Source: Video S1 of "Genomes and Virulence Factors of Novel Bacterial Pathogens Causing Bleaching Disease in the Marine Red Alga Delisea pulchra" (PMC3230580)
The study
The authors sequence the genome of Nautella sp. R11, a Roseobacter-clade bacterium isolated from the red alga Delisea pulchra, compare it with related strains, and test the strains on laboratory-grown algae.

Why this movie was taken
It shows D. pulchra tissue exposed to strain R11. In the paper's assay, algae were grown without bromide so that they lack their furanone chemical defence, treated with antibiotics to remove other surface bacteria, rinsed, inoculated with 10^6 cfu/ml bacteria and kept at 25°C for 5 days, then viewed by light microscopy. That this clip comes from exactly that assay is likely but not stated. Single panel, transmitted light, 1000× magnification. No stain or fluorescent marker is described; healthy algal cells are red from photosynthetic pigment. No scale bar, clock or frame interval is given; many frames are repeats.

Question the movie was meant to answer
What do the algal cells look like after exposure to R11, including their colour, and are bacteria visible, where are they relative to the algal cells, and do they move?

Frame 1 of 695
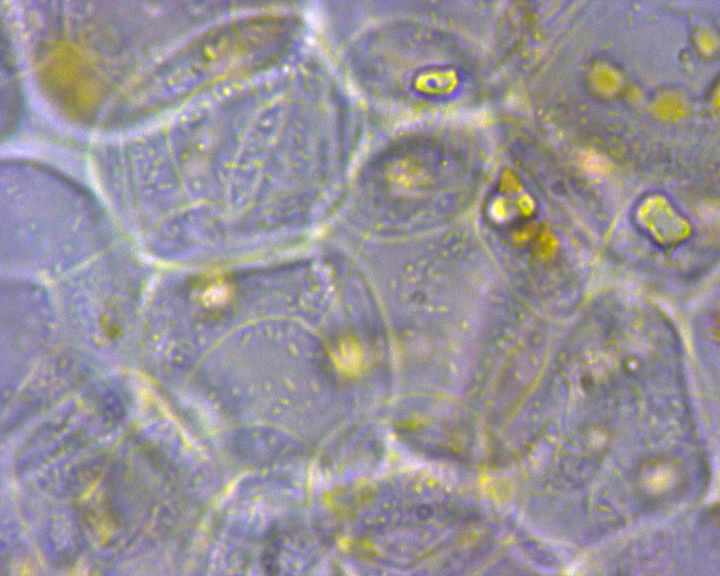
Tissue of the red alga *Delisea pulchra* is a mosaic of walled cells, each normally lined with plastids whose phycobiliproteins, mainly phycoerythrin, harvest light and make the cell red. The living alga also makes brominated furanones, which in other work interfere with bacterial quorum sensing and limit colonisation. Without bromide it cannot make them, so if this clip comes from the paper's assay, *Nautella* R11 meets a host stripped of that defence. The movie asks what then happens to the cells, and where the bacteria are.

The algal cells here have already lost their red. Their walls still join in an angular network, but most interiors are nearly colourless, with pigment-like material reduced to scattered yellow-brown clumps. The bright, angular bodies may be crystals or condensed cell contents. Several cells hold folded or curved inner outlines, possibly protoplasts or membranes pulled from the wall, which would fit dying cells.

Specks and short rods of bacterial size lie within many cell outlines, some of them near a curved boundary in one pale cell. They are probably bacteria, though plastid debris or starch grains could look similar. One focal plane cannot prove they are inside rather than above or below, and one frame cannot show swimming or establish that R11 caused the bleaching.

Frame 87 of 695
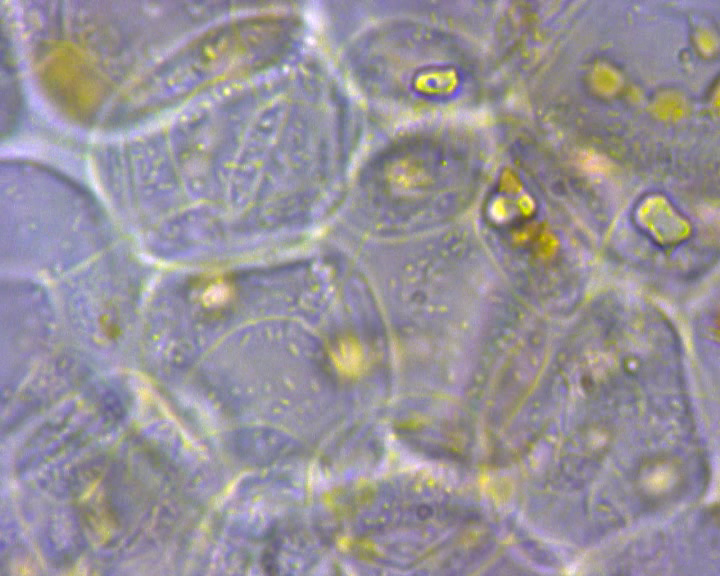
The algal cells show no further breakdown over this interval: walls, inner outlines and yellow-brown remnants hold their shape and place, like static remains without streaming. Not all of the probable bacteria are static, however. In the broad pale cell next to the pale central one, a bright rod drifts about half its own length and swings more upright, while two rods lying end to end in the same cell stay put. The rod is therefore loose in fluid, as a single bacterium would be, and the wall beside it does not move with it.

Just inside the curved boundary in the pale central cell, several short rods stand roughly end-on to the line. Most stay close to their places, but two neighbours rock relative to each other, going from tilted to nearly parallel. In the Roseobacter *Phaeobacter inhibens*, cells attach to one another by one sticky pole (PMC4641667). Tethering by a pole would let a rod rock without leaving, so these are probably held bacteria, though rods caught in soft residue could behave the same way. Neither motion is directed swimming, and the focal depth leaves open whether the rods lie inside the cells.

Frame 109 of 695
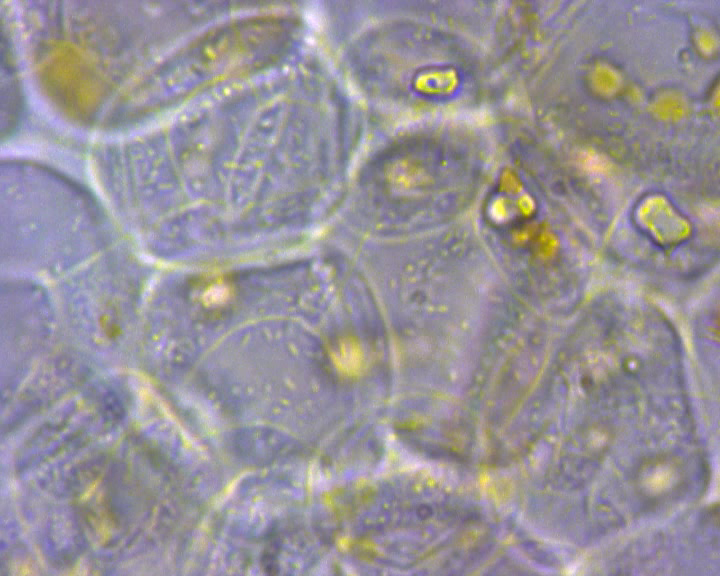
The algal remains do not change, with no streaming and no further loss of pigment, but small particles among them keep moving. A faint speck in the large clear cell beside the folded one shifts by nearly half a rod length, so that cell probably holds liquid in which small bodies are jostled. The loose rod in the broad pale cell stays near its last place and remains roughly upright.

The two rocking rods inside the curved boundary of the pale central cell tilt slightly but do not leave, and other rods and specks near them move less. A bacterium suspended in water is jostled by Brownian motion even without swimming, so the difference between these particles probably reports how firmly each is tethered or embedded. It says little about which are alive. No particle makes a directed run, and the real time elapsed is unknown.

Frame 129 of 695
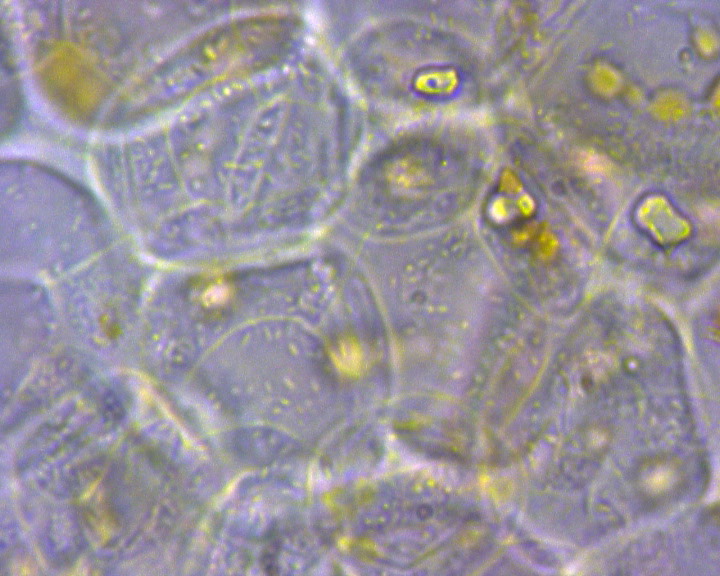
The loose rod in the broad pale cell turns sharply over this interval, from upright to nearly flat, while the algal walls and pigment remnants around it do not move. A rod that can swing this far without travelling far is free to rotate, so it is probably a bacterium suspended in liquid or held by one point. Rotational Brownian motion could do this, as could a flagellum turning a tethered cell.

The folded cell shows the opposite state. Short rods of similar size lie between its folds at mixed angles, some flat and some oblique, and keep those positions. Similar size supports bacteria over irregular plastid debris, and their presence within a second cell outline suggests colonisation is not confined to one curved boundary. Some are probably stuck along their sides, or caught in residue between collapsed membranes or wall layers.

Dead cells could offer such bacteria leaked nutrients, but nothing here shows feeding or division. Whether the rods entered the cells or lie on their outer faces remains open.

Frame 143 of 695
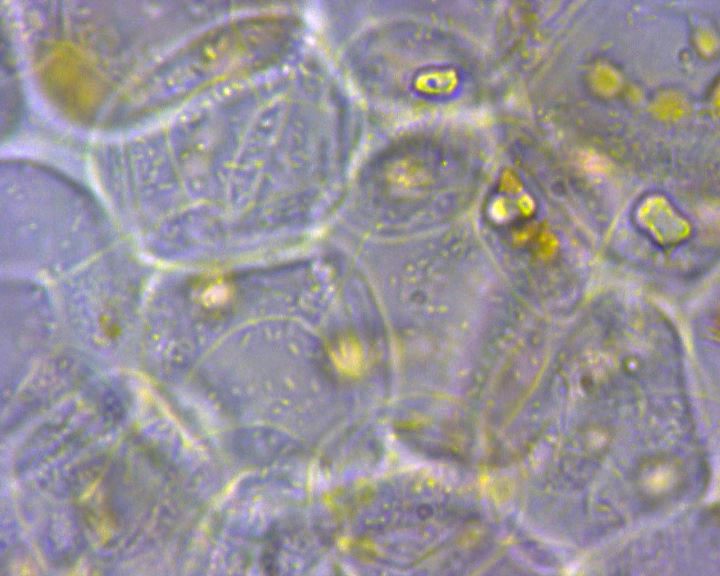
The loose rod in the broad pale cell, now lying flat, shifts about half its length sideways toward the edge of the neighbouring narrow cell. Walls, folds and pigment remnants hold still, and so do the rods between the folds of the folded cell. The rod therefore moves on its own. A displacement this short fits drift or Brownian jostling and does not need swimming.

The large, clear cell beside the folded one offers a contrast: it contains only a few faint specks, at least one of which moves slightly, while its neighbour holds many fixed rods. If these are bacteria, they are unevenly spread and unevenly held, probably because folded membranes and wall layers offer more surface to stick to or more residue to be caught in, whereas the clear cell is mostly fluid. Focal depth could produce part of the difference in number, since rods on the clear cell's upper or lower face would be out of focus.

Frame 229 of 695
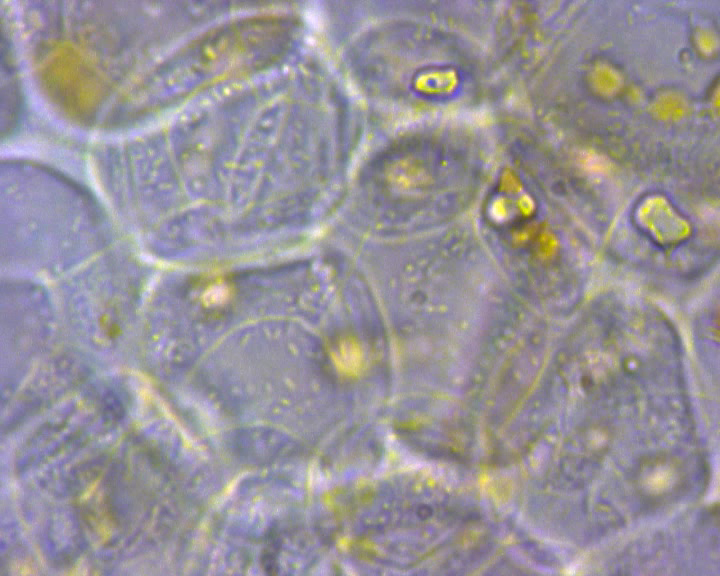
The algal cells again show no visible change, but the loose rod in the broad pale cell goes on moving over this longer stretch. It wanders by most of a rod length, partly back the way it came, and changes angle as it goes. Returning on itself fits jostling in a small pocket of fluid better than a swimmer's run. The two rocking rods inside the curved boundary of the pale central cell also change tilt without leaving, while rods between the folds of the folded cell keep their places and angles.

The small cell wedged between the clear cell and the pale central one shows another kind of content: fine, crowded grains around a single yellow-brown remnant, all stationary. These grains look rounder and more closely packed than the rods, so they are probably coagulated cytoplasm or broken-down plastid material, though bacteria seen end-on could look similar. In a living cell, such small particles would often jiggle or drift. Their stillness fits set, dead contents, so specks alone should not be counted as bacteria here.

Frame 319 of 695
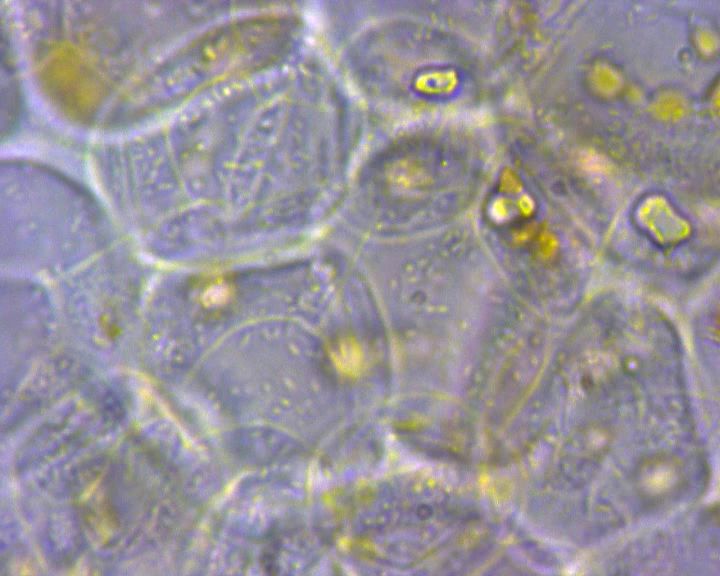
The loose rod in the broad pale cell makes its largest excursion yet, a little over one rod length, and comes to lie close to the edge of the neighbouring narrow cell, changing angle on the way. It travels by small irregular steps and wanders near that edge once there, so it looks like a body drifting in liquid that meets a boundary. This could be a non-motile bacterium, a dead one or a weakly moving live one. R11 carries the means to swim, since flagellin is the most abundant protein it releases in culture (PMC5489592), but this path does not show it swimming.

Inside the curved boundary of the pale central cell, the two rocking rods swing until their inner ends lie close together and they form a V, with their outer ends still near the line. The wedged cell's grains and pigment remnant, and the rods in the folded cell, do not take part. The tissue thus mixes set contents with pockets where particles can move.

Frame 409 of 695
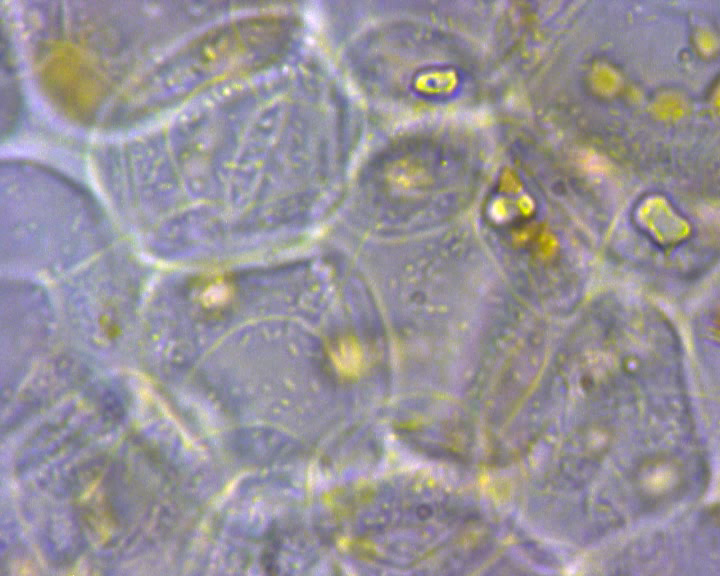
The loose rod now stays beside the edge of the narrow cell, moving back and forth by about half its length and tilting, with no net departure. It may be lightly stuck there, or simply slowed near the boundary. In the pale central cell, one of the two rocking rods changes place and tilt by a fraction of its length while its partner moves less. The bleached cells themselves show no net change.

The folded cell offers a second example of ordered attachment, because a row of closely spaced, short bright bodies lines the inside of its upper wall and holds its place. These are probably bacteria lodged side by side along the wall, firmly enough that they do not rock as the pair next door does, although wall texture or small membrane blebs left by a shrinking protoplast could also look beaded. The wedged cell's grains also stay in place, in keeping with set contents.

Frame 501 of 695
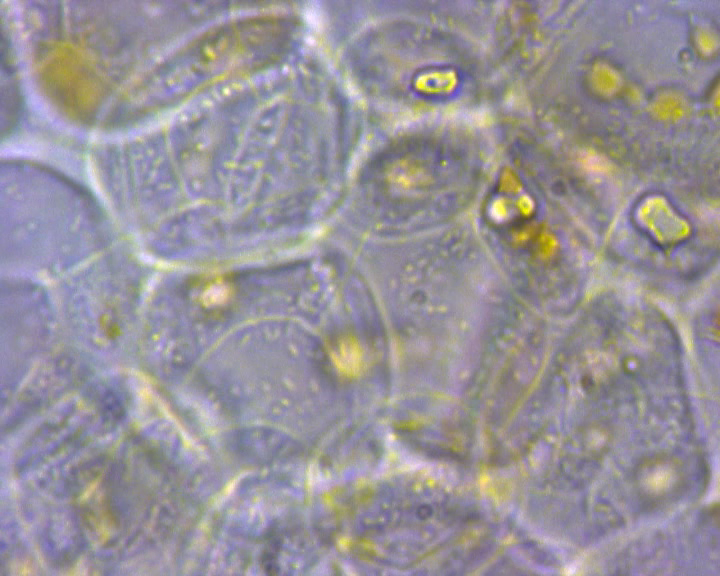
Walls, folds and pigment remnants persist, and movement stays limited to single particles. In the pale central cell, the more mobile of the two rocking rods shifts by nearly half a rod length and tilts, yet remains beside its partner and the curved boundary, as a tethered or confined bacterium would. The loose rod beside the narrow cell shrinks to a compact bright spot for part of the interval and then lengthens again while hardly travelling. A rod does this when it tips toward the viewer, so it probably turns in three dimensions, in a layer of fluid deeper than its own width.

The folded cell has a small fluid space too: beneath its beaded wall a faint round body fades as if leaving the focal plane, while the rods between the folds remain fixed. The wedged cell's grains keep one pattern. None of these motions is a directed run, so bacteria that can move are shown, but swimming is not.

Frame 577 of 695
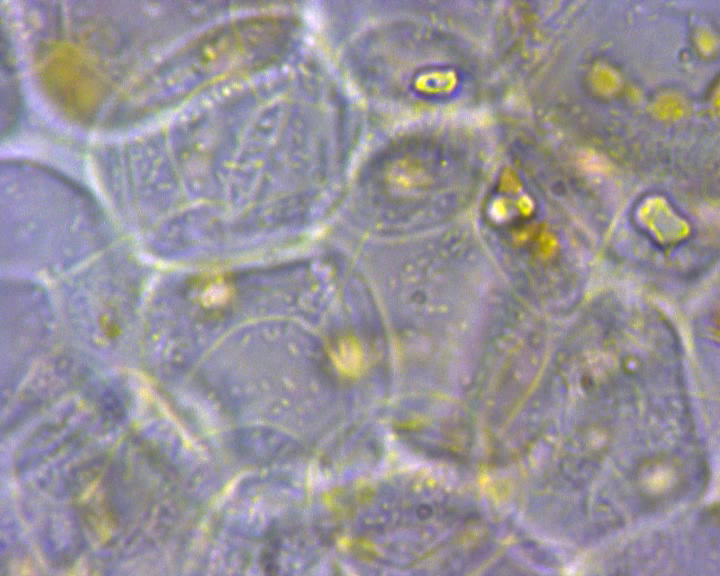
The loose rod beside the narrow cell keeps jostling over about half a rod length, and a speck in the large clear cell moves by a smaller amount, while the algal remains around both are unchanged. The two rocking rods in the pale central cell shift slightly and stay near the curved boundary. These particles lie in different cell outlines and do not move together, so the motion is theirs and not a drift of the tissue.

The small wedged cell is a useful control. Its fine grains and yellow-brown remnant keep their pattern as faithfully as the fixed rods in the folded cell, so its contents are probably set. Fluid pockets therefore occur in some cell outlines and not others, which would follow if the cells had broken down to different degrees, although particles lying above or below the cells could give the same picture. No particle makes a directed run.

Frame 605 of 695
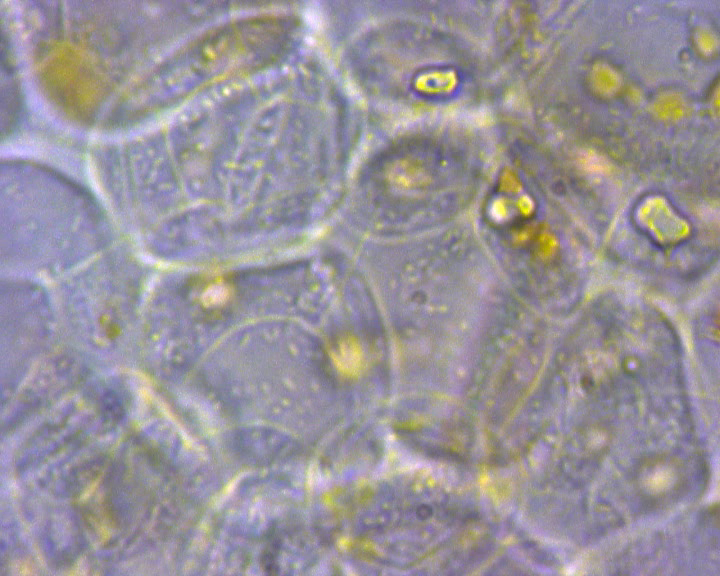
The loose rod beside the narrow cell moves again, by most of a rod length, and swings to a new angle. It does so along the edge and away from it without crossing the broad cell, so it is still free but has not made a swimming run. The wedged cell's grains and lobed yellow-brown remnant keep their arrangement, as do the rods in the folded cell, which fits set residue.

The large clear cell is less empty than it seemed. One of its faint marks is elongated, close to the size of the rods next door, and holds its oblique angle while a round speck nearby shifts by about half a rod length. The elongated one is probably a bacterium lying out of focus against the cell's upper or lower wall, and the speck is probably suspended in fluid. Focal depth could therefore explain part of the uneven spread between cells.

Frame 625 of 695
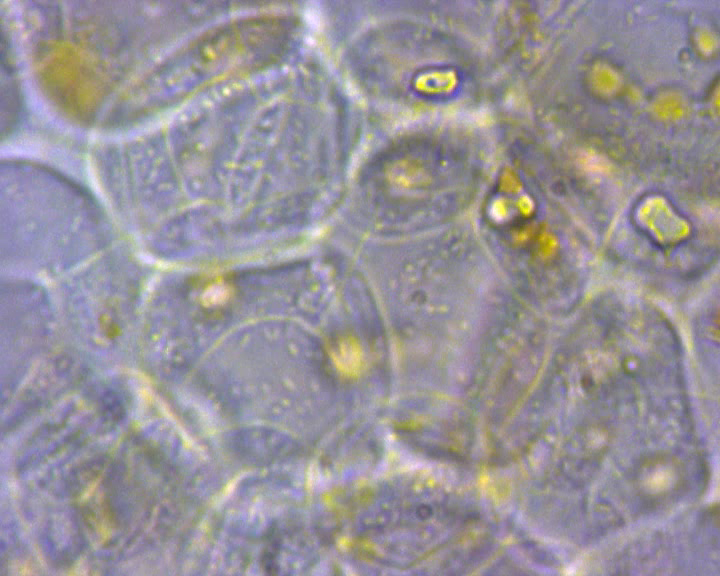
The tissue shows no net change over this short interval, and the wedged cell's grains and the folded cell's rods keep their arrangement. The speck in the large clear cell again moves by nearly half a rod length, and the loose rod beside the narrow cell by less, so fluid persists around both.

The rods by the curved boundary in the pale central cell lie just inside the line with a narrow gap. The line may be only the edge of a domed surface, perhaps a shrunken protoplast or an overlying wall, with rods held on its sloping face or in residue beside it. The two rocking rods form a V here. They have appeared as separate rods since the start and reached this form by changing tilt, so the V is a chance meeting of two neighbours as readily as a recently divided pair; no division is seen, and no rod swims.

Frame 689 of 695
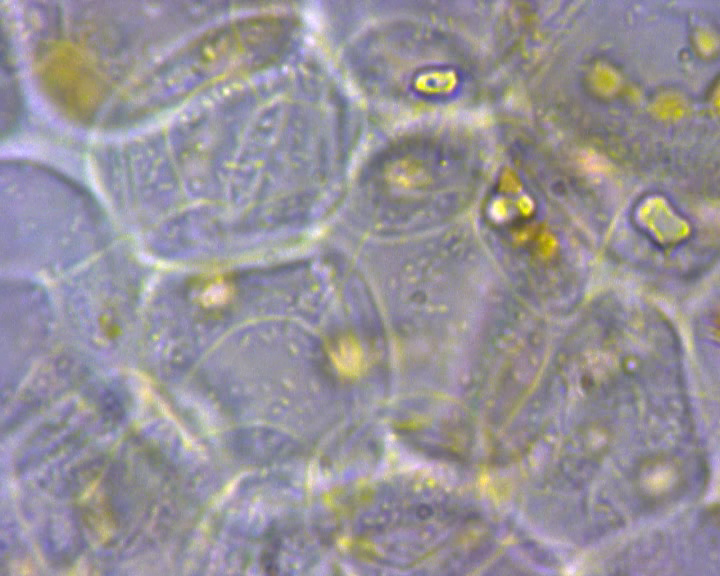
The bleached algal tissue ends as it began: its walls, folds and pigment remnants persist, with no streaming or fresh breakdown, and the folded cell's rods and the wedged cell's grains keep their places. Single particles still move. The more mobile of the two rocking rods in the pale central cell swings flatter, opening the V, and shifts by a few tenths of a rod length. The loose rod keeps jostling beside the narrow cell, less than two rod lengths from where it was first seen.

The movie therefore shows pigment-poor, probably dead cells with probable bacteria within their outlines, most of them held, a few rocking as if tethered, and at least one loose. The loose and rocking rods fit Brownian motion in fluid-filled or collapsed cells, and weak flagellar activity cannot be excluded. No rod crosses a cell in a directed run, although one too faint, or moving between successive pictures, could be missed. Whether these bacteria are inside the cells, are R11, or caused the bleaching is not settled.

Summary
In living *Delisea pulchra*, plastids rich in phycoerythrin make each walled cell red, and brominated furanones help limit bacterial colonisation. At frame 1 these cells are already pale. Their walls still form a network, but pigment is reduced to yellow-brown remnants and several cells hold folded or curved inner outlines. From frames 1 to 689 the walls, folds and remnants keep their form, without visible streaming or further breakdown. The tissue therefore looks like the remains of probably dead cells, and bleaching itself was not filmed.

Particles of bacterial size lie within many cell outlines and behave in three ways. Most are held: rods between the folds of the folded cell, a beaded row on its wall and the grains of the small wedged cell keep their places. Two rods just inside the curved boundary of the pale central cell rock relative to each other, from nearly parallel to a V, without leaving. One bright rod in the neighbouring broad pale cell is loose: it turns, tips out of the focal plane and drifts a little over one rod length by frame 319, then jostles beside the edge of the next cell. Specks in the large clear cell also move. Real elapsed times are unknown.

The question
The movie answers most of it. Colour is clear: from frame 1 onward, most cells lack red and keep only yellow-brown remnants. Bacteria are probably visible as short rods and specks within cell outlines, best seen in the folded, central and broad pale cells (frames 1, 129 and 319), but one focal plane cannot separate inside from above or below. In this type of assay R11 is reported to enter between and within algal cells, with bleaching (PMC4602140), so an internal position is plausible. Some rods do move, most clearly the loose rod (frames 109 to 319) and the rocking pair (frames 1 to 689). Their motion is confined and irregular, as expected for Brownian jostling or tethering, and no directed swimmer of similar contrast appears. Weak flagellar motion, or a swimmer too faint or too fast, is not excluded. Neither R11's identity nor its causing the bleaching is shown.

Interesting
1. The remaining pigment is yellow-brown, including rounded globules in one large cell. Water-soluble phycobiliproteins may be lost before membrane-bound or lipid-soluble chlorophyll and carotenoids. The colour is certain, the explanation moderately likely. Microspectroscopy and time-lapse from the red stage, with R11 and uninoculated controls, would test it.

2. Neighbouring cells differ in particle load and in how freely particles move: the folded cell is crowded with fixed rods, while the large clear cell and the broad pale cell hold fewer, some of them loose. Collapsed membranes may trap bacteria, while cells with fluid contents leave them free. The difference in movement is well supported. Its cause is uncertain, and focal depth could mimic the difference in load. Confocal stacks with labelled R11 and a wall stain, and timed tracking of live, killed and non-flagellated bacteria, would separate position, tethering and swimming.

3. Several cells contain bright, angular bodies with sharp edges. They could be crystals, condensed cell contents or material from the gland cells that store furanones in this alga; the last is a guess, and less likely if bromide was absent. Polarised light, Raman spectroscopy and comparison of algae grown with and without bromide could distinguish these.

